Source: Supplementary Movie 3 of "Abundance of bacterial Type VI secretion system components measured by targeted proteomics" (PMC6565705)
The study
The authors use targeted mass spectrometry to count copies per cell of the components of the Type VI secretion system (T6SS), a contractile machine that delivers effectors into target cells, in three bacterial species, and compare protein levels with T6SS assembly in live cells.

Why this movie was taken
It compares live Vibrio cholerae lacking TssE (a baseplate component), VasX (a secreted effector), or both. All strains carry TssB-msfGFP (green), a fluorescent subunit of the T6SS sheath; the sheath assembles from soluble subunits, contracts and is then disassembled. Only the GFP channel is shown. Cells were grown in LB to OD600 about 0.6, concentrated and imaged on a thin pad. Four panels, each a separate field of 52 × 52 µm: top left WT (the parent tssB-msfGFP strain), top right ΔtssE, bottom left ΔvasX, bottom right ΔvasXΔtssE. One frame every 10 s; the printed clock (min:s) runs from 00:00 to 04:30. Scale bar 5 µm.

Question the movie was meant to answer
Does the absence of TssE, VasX, or both affect sheath assembly and its dynamics in these cells, and if so, how?

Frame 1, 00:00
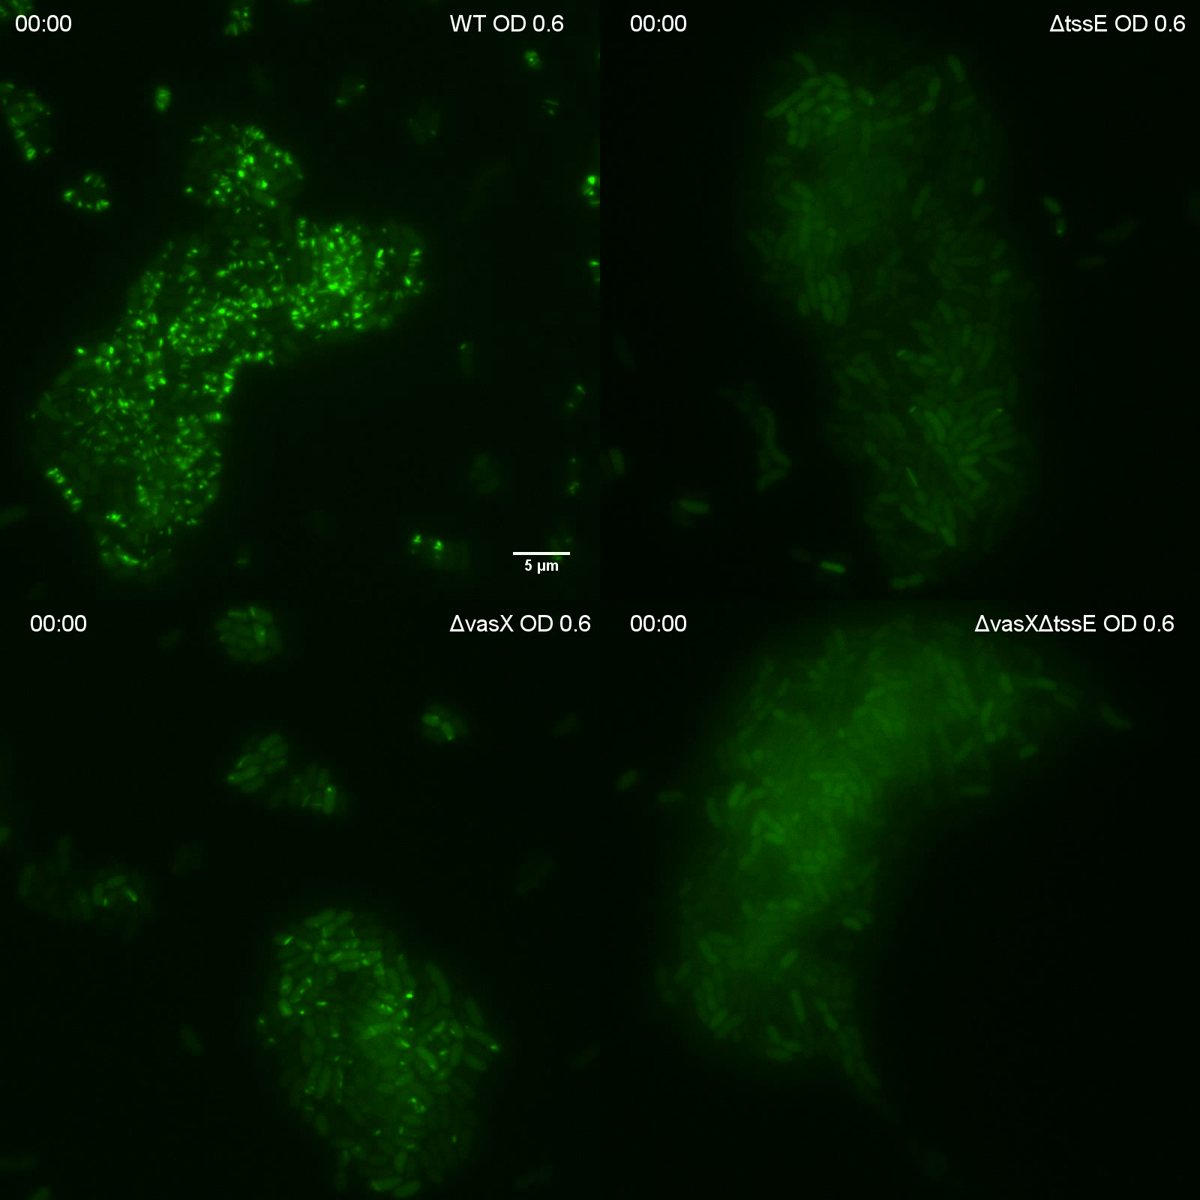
The type VI secretion system is a contractile spear gun that *Vibrio cholerae* builds inside its own cytoplasm. A baseplate, which includes TssE, docks on an envelope-spanning complex, and TssB/TssC subunits polymerise from it as a sheath around an Hcp tube whose tip carries effectors such as VasX. From other work, the sheath contracts within milliseconds to fire the tube, and ClpV then unfolds it to recycle subunits. The deletions ask whether sheath building needs the baseplate part TssE, and whether it is influenced by the cargo VasX.

TssB-msfGFP reports how each cell splits its subunits between a soluble pool and sheaths. Wild-type cells have put much of theirs into sheaths: bright foci and short rods, often several per cell, stand out from dim cytoplasm. Cells lacking VasX still assemble, but fewer show sheaths and more TssB stays spread through the cell body. Without TssE, TssB is present but almost entirely diffuse, outlining whole cells, with only a few possible small sheaths. The double mutant looks diffuse too, although haze from its thick cluster could hide rare ones. The tssE defect therefore probably lies in starting sheaths rather than making subunits. A single frame cannot show which sheaths are extended, contracted or being dismantled.

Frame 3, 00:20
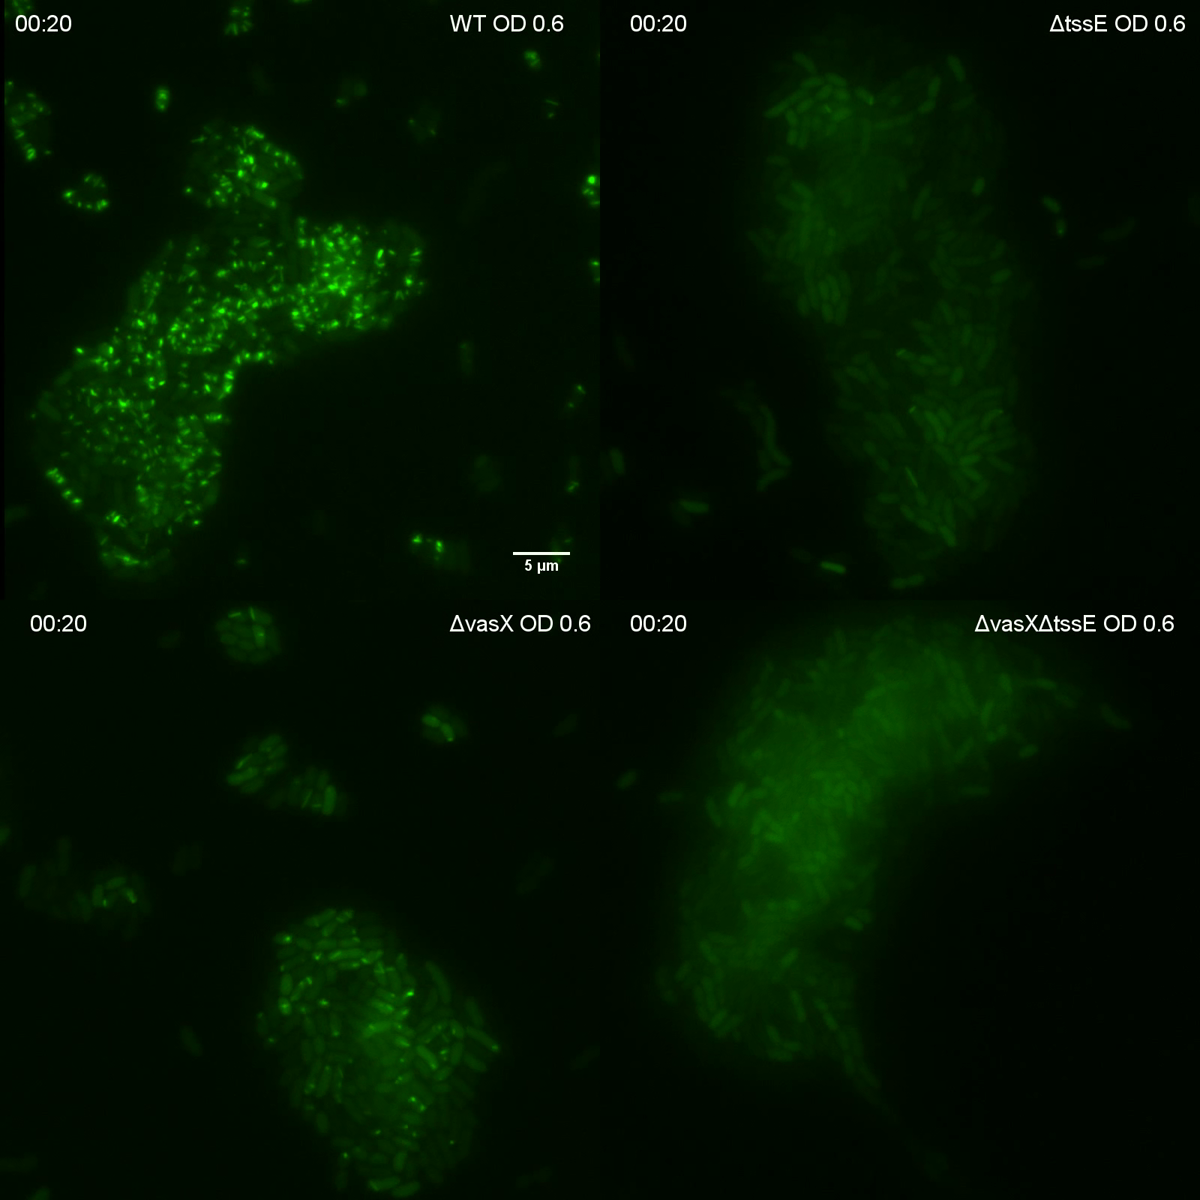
The wild-type cells keep most of their sheath signal in place for 20 s: the row of sheaths along the cluster's edge and those in the small outlying groups can be followed throughout, while some others brighten, dim or change shape. In *V. cholerae*, a sheath typically takes tens of seconds to extend and then be taken apart by ClpV, so such a mixture fits cells that are out of step with each other. Contraction itself is too fast for 10 s sampling, and I cannot assign a firing to any one sheath.

Cells lacking VasX also retain sheaths, though several foci fade. Some of that could be ClpV disassembly, but slight overall dimming means bleaching or focus may contribute. Without TssE, most TssB stays soluble, yet the few assemblies do not all behave alike. A spot at the tip of one cell on the cluster's flank loses almost half its contrast in 20 s, and a polar spot in a cell lying apart also weakens, while several short lines hold steady. The rest of the field dims only slightly, so those two spots are probably sheaths being dismantled; assembly is infrequent rather than abolished. The double mutant shows no clear sheath, so losing VasX does not rescue the tssE defect.

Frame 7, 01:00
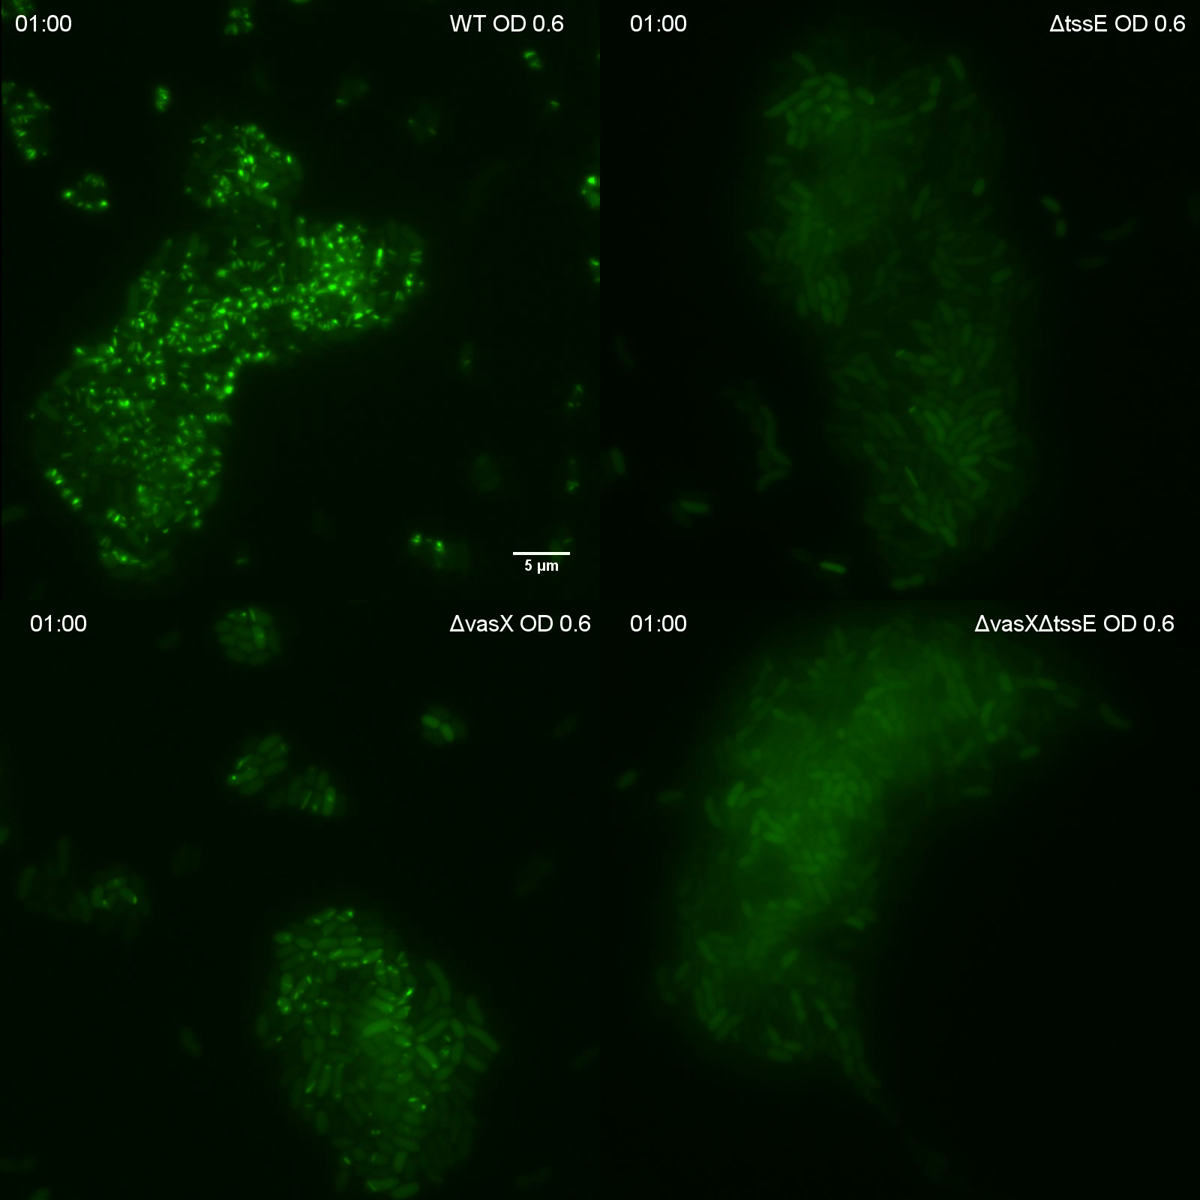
The wild-type population holds a high share of its TssB in sheaths while individual sheaths turn over. Across this interval some foci dim or change shape while others brighten, yet the cluster stays almost as densely studded as before, so assembly and ClpV recycling are probably close to balance. Many sheaths, including the row along the cluster's edge, have now stayed put for a full minute. They may be extended sheaths waiting to fire, contracted ones slow to be dismantled, or successive sheaths rebuilt at one site.

The ΔvasX cells give a likely firing. In a small neighbouring group, a sheath lying across one cell stays a line of about 1.3 µm until 00:50, then is a brighter spot of about 0.5 µm at 01:00, as expected when a sheath contracts. A longer oblique sheath in the next cell stays extended. VasX is therefore not essential for building a sheath or, probably, for contracting it, although the soluble pool remains more prominent than in wild type.

In ΔtssE, the two weakening spots are gone by 00:40, one at the cluster's flank and one in the cell lying apart, which is now evenly lit. Several short lines persist unchanged. Some sheaths are thus taken apart without TssE while others last, and no clear new one has replaced the losses. The double mutant remains diffuse.

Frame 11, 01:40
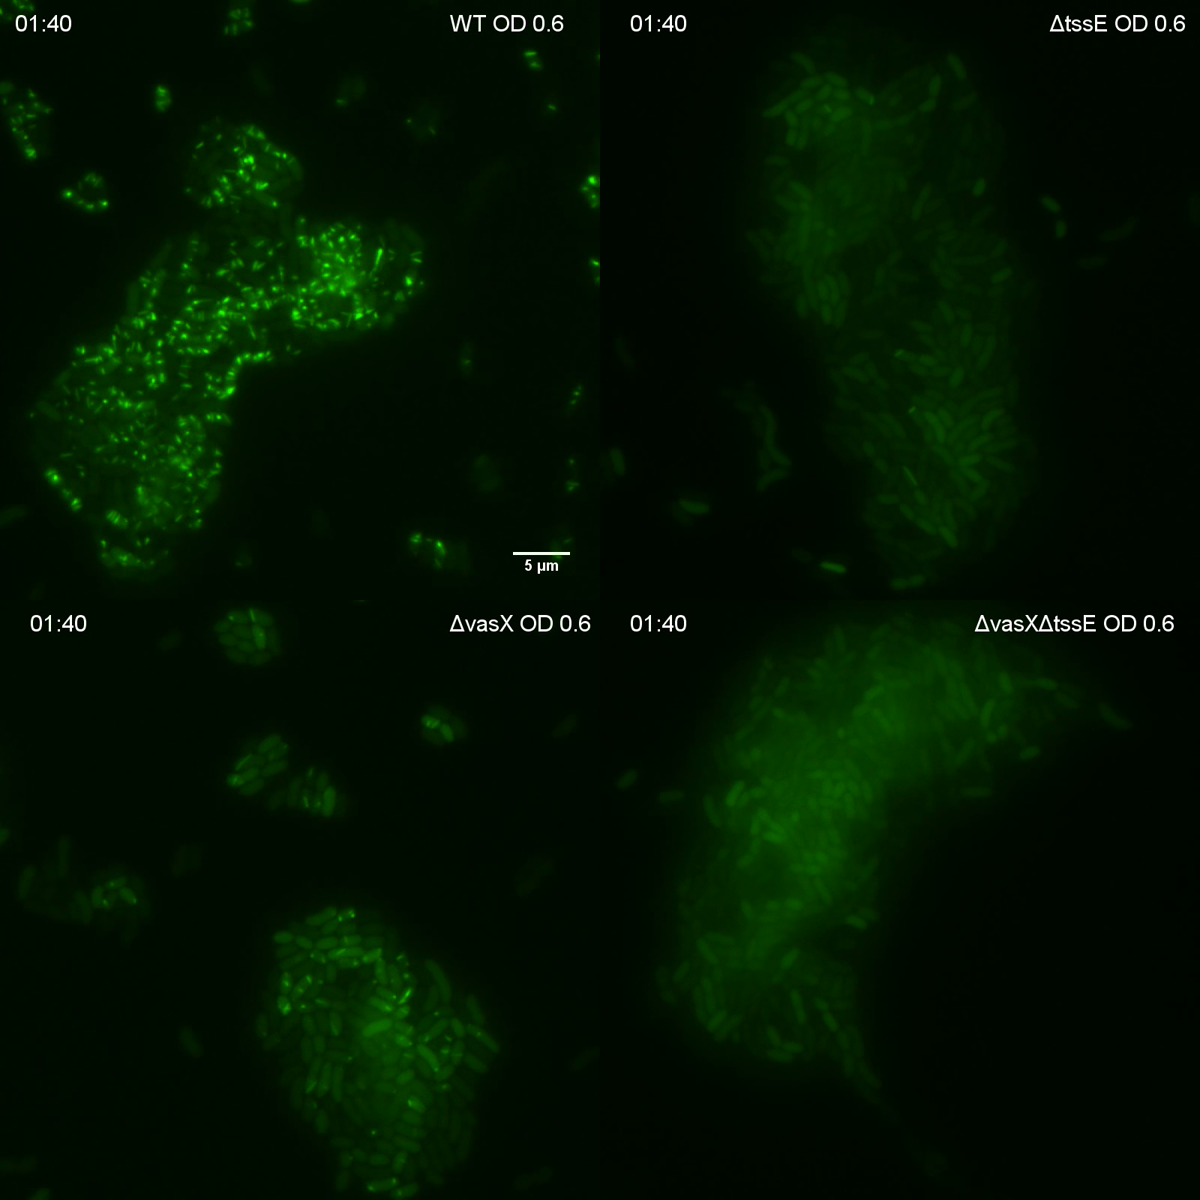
Wild-type cells keep rebuilding sheaths about as fast as they lose them. Individual foci in the cluster brighten, fade or change shape, yet its density of sheaths barely changes over these 40 s. One unusually long sheath near the cluster's free end remains a straight rod throughout. In other work sheaths contract to about half their length (PMC5511345), so this one is probably extended and has not yet fired. That favours waiting sheaths for at least part of the stable population, although short, lasting foci could still be contracted or seen end-on.

ΔvasX cells retain several foci along the cluster's edge and interior. In the small group where one sheath had shortened, the oblique sheath of the next cell follows: it is about 1.5 µm long at 01:10, then about 1.0 µm and brighter at 01:20, and it has a changed angle by 01:40. A brighter, shorter sheath fits contraction better than bleaching or defocus, which would only dim it. A new short line also appears at the tip of this group. Cells without VasX therefore still fire and start sheaths.

In ΔtssE the remaining short lines persist with almost no change, and most TssB remains unassembled. The double mutant is unchanged, so its subunits still find few, if any, productive starting sites.

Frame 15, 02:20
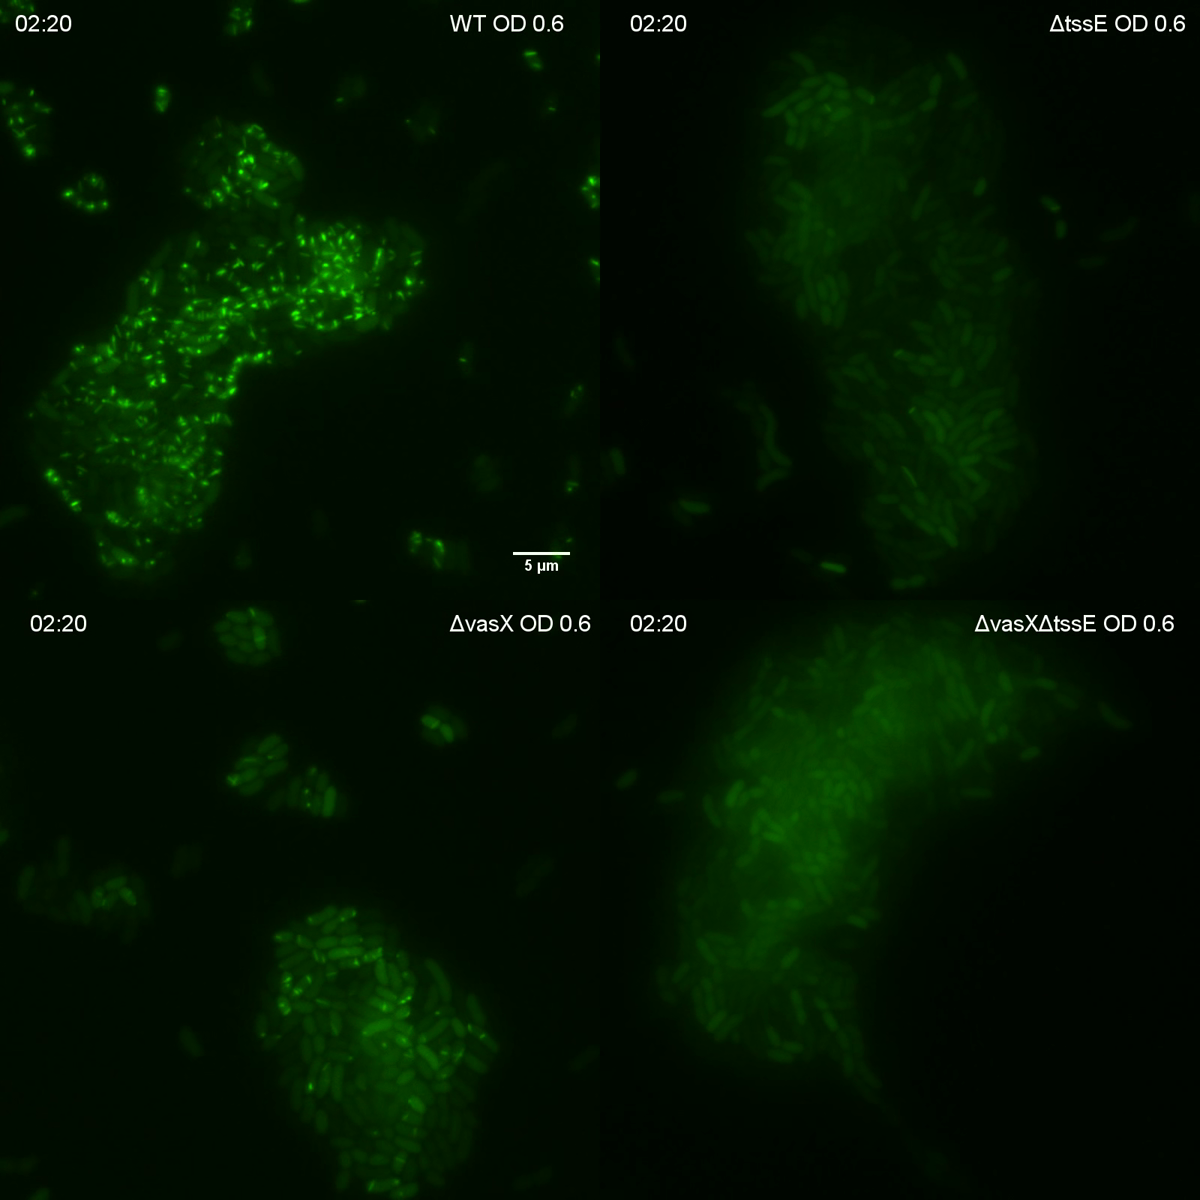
The ΔtssE cells now show that they can still start a sheath. In one cell lying apart from the cluster, evenly lit until 01:50, a short line appears across one end by 02:00, reaches about 1 µm within one or two samples, and is still there at 02:20. Its neighbour stays diffuse. Once begun, such a sheath grows within 10 to 20 s, so without TssE the rare step is probably starting rather than adding subunits. The other short lines persist. The double mutant starts nothing visible, which raises the possibility that the remaining ΔtssE assembly needs VasX.

The wild-type cells continue to take apart some sheaths and build others. The unusually long sheath near the cluster's free end keeps its length but dims by about a sixth, more than its surroundings. It shows no snap to a shorter form, so this could be slow loss of TssB, tilt or focus. The surrounding cluster is still densely studded, so new assembly roughly offsets losses.

ΔvasX cells also cycle their subunits: in the small group that had shortened its sheaths, the lines have become two compact spots in an otherwise more evenly lit cell, while another group builds a line. A few spots appear at the main cluster's margins. This effector is not essential for starting assembly, though fewer sheaths are present at once.

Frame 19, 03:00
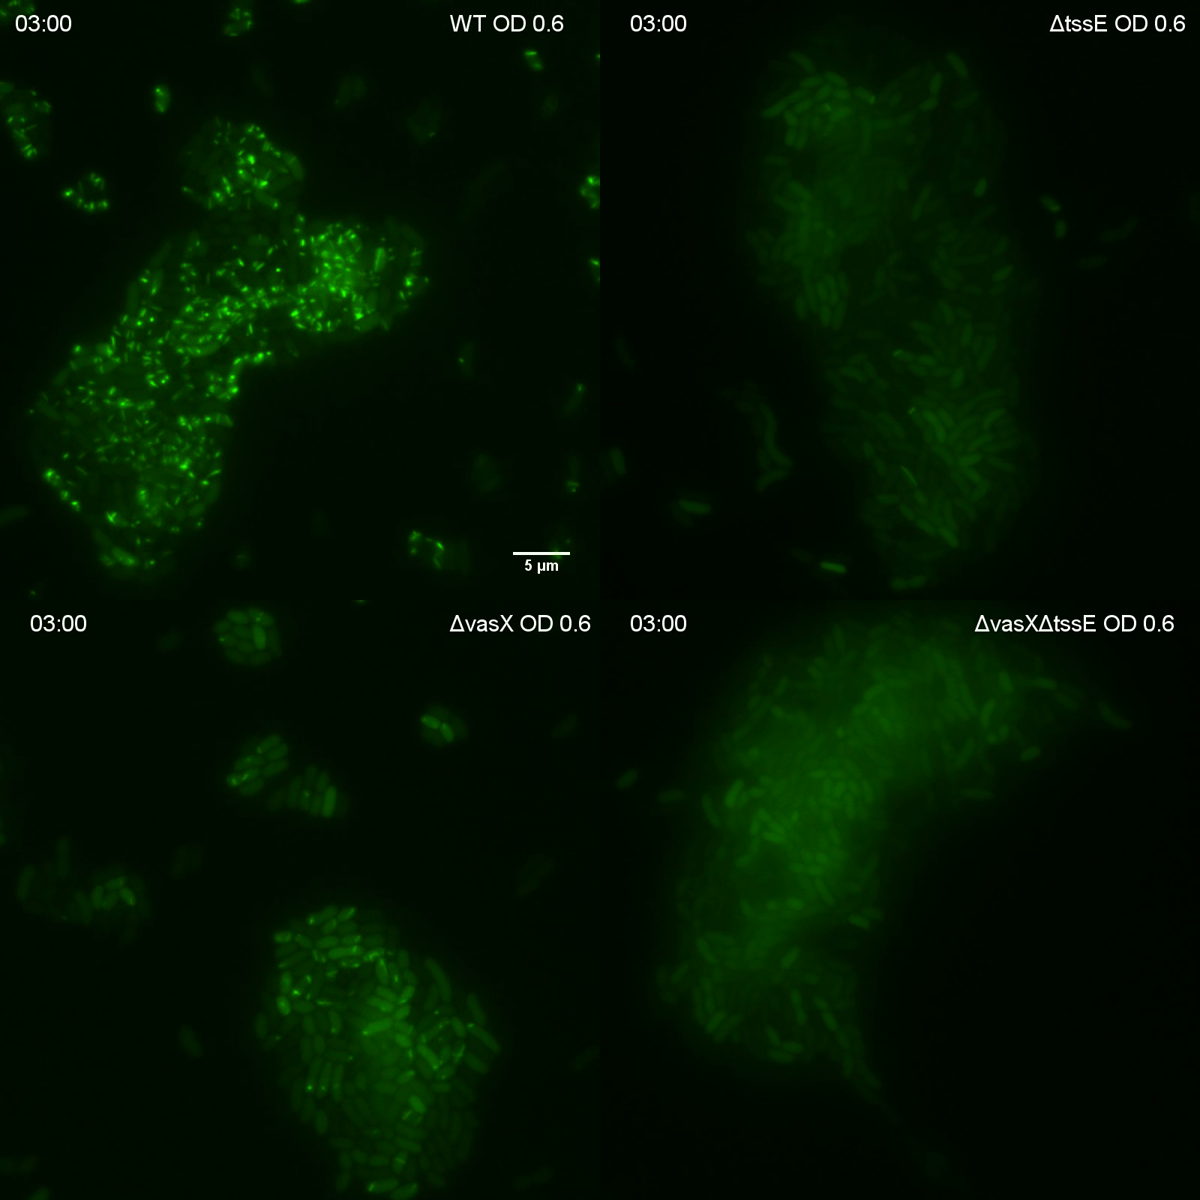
Wild-type cells still pass TssB between sheaths and the soluble pool without emptying either. At the cluster end opposite the long sheath, several foci fade and leave cells with more diffuse signal, as expected if ClpV returns subunits to the pool. Elsewhere foci sharpen or brighten, and the cluster stays densely studded. The long sheath goes on fading: it is still a line at its site, but faint, and the body of its cell now glows around it. The total signal at that place hardly changes, so TssB has probably moved from the sheath into the cell's pool, although tilt or focus could contribute. In an isolated cell, the last small sheath shrinks to a spot and disappears by 02:50 to 03:00, leaving that cell evenly lit.

In one small ΔvasX group, a cell's bright line gives way to mostly diffuse TssB within tens of seconds, while neighbouring groups show small spots. Cells without VasX therefore probably still recycle sheaths, although fewer stand at once.

ΔtssE cells keep their short lines, including the one in the cell lying apart, and start no further clear sheath; the double mutant remains diffuse. Three minutes with abundant subunits and very few starts favour rare initiation over slow growth.

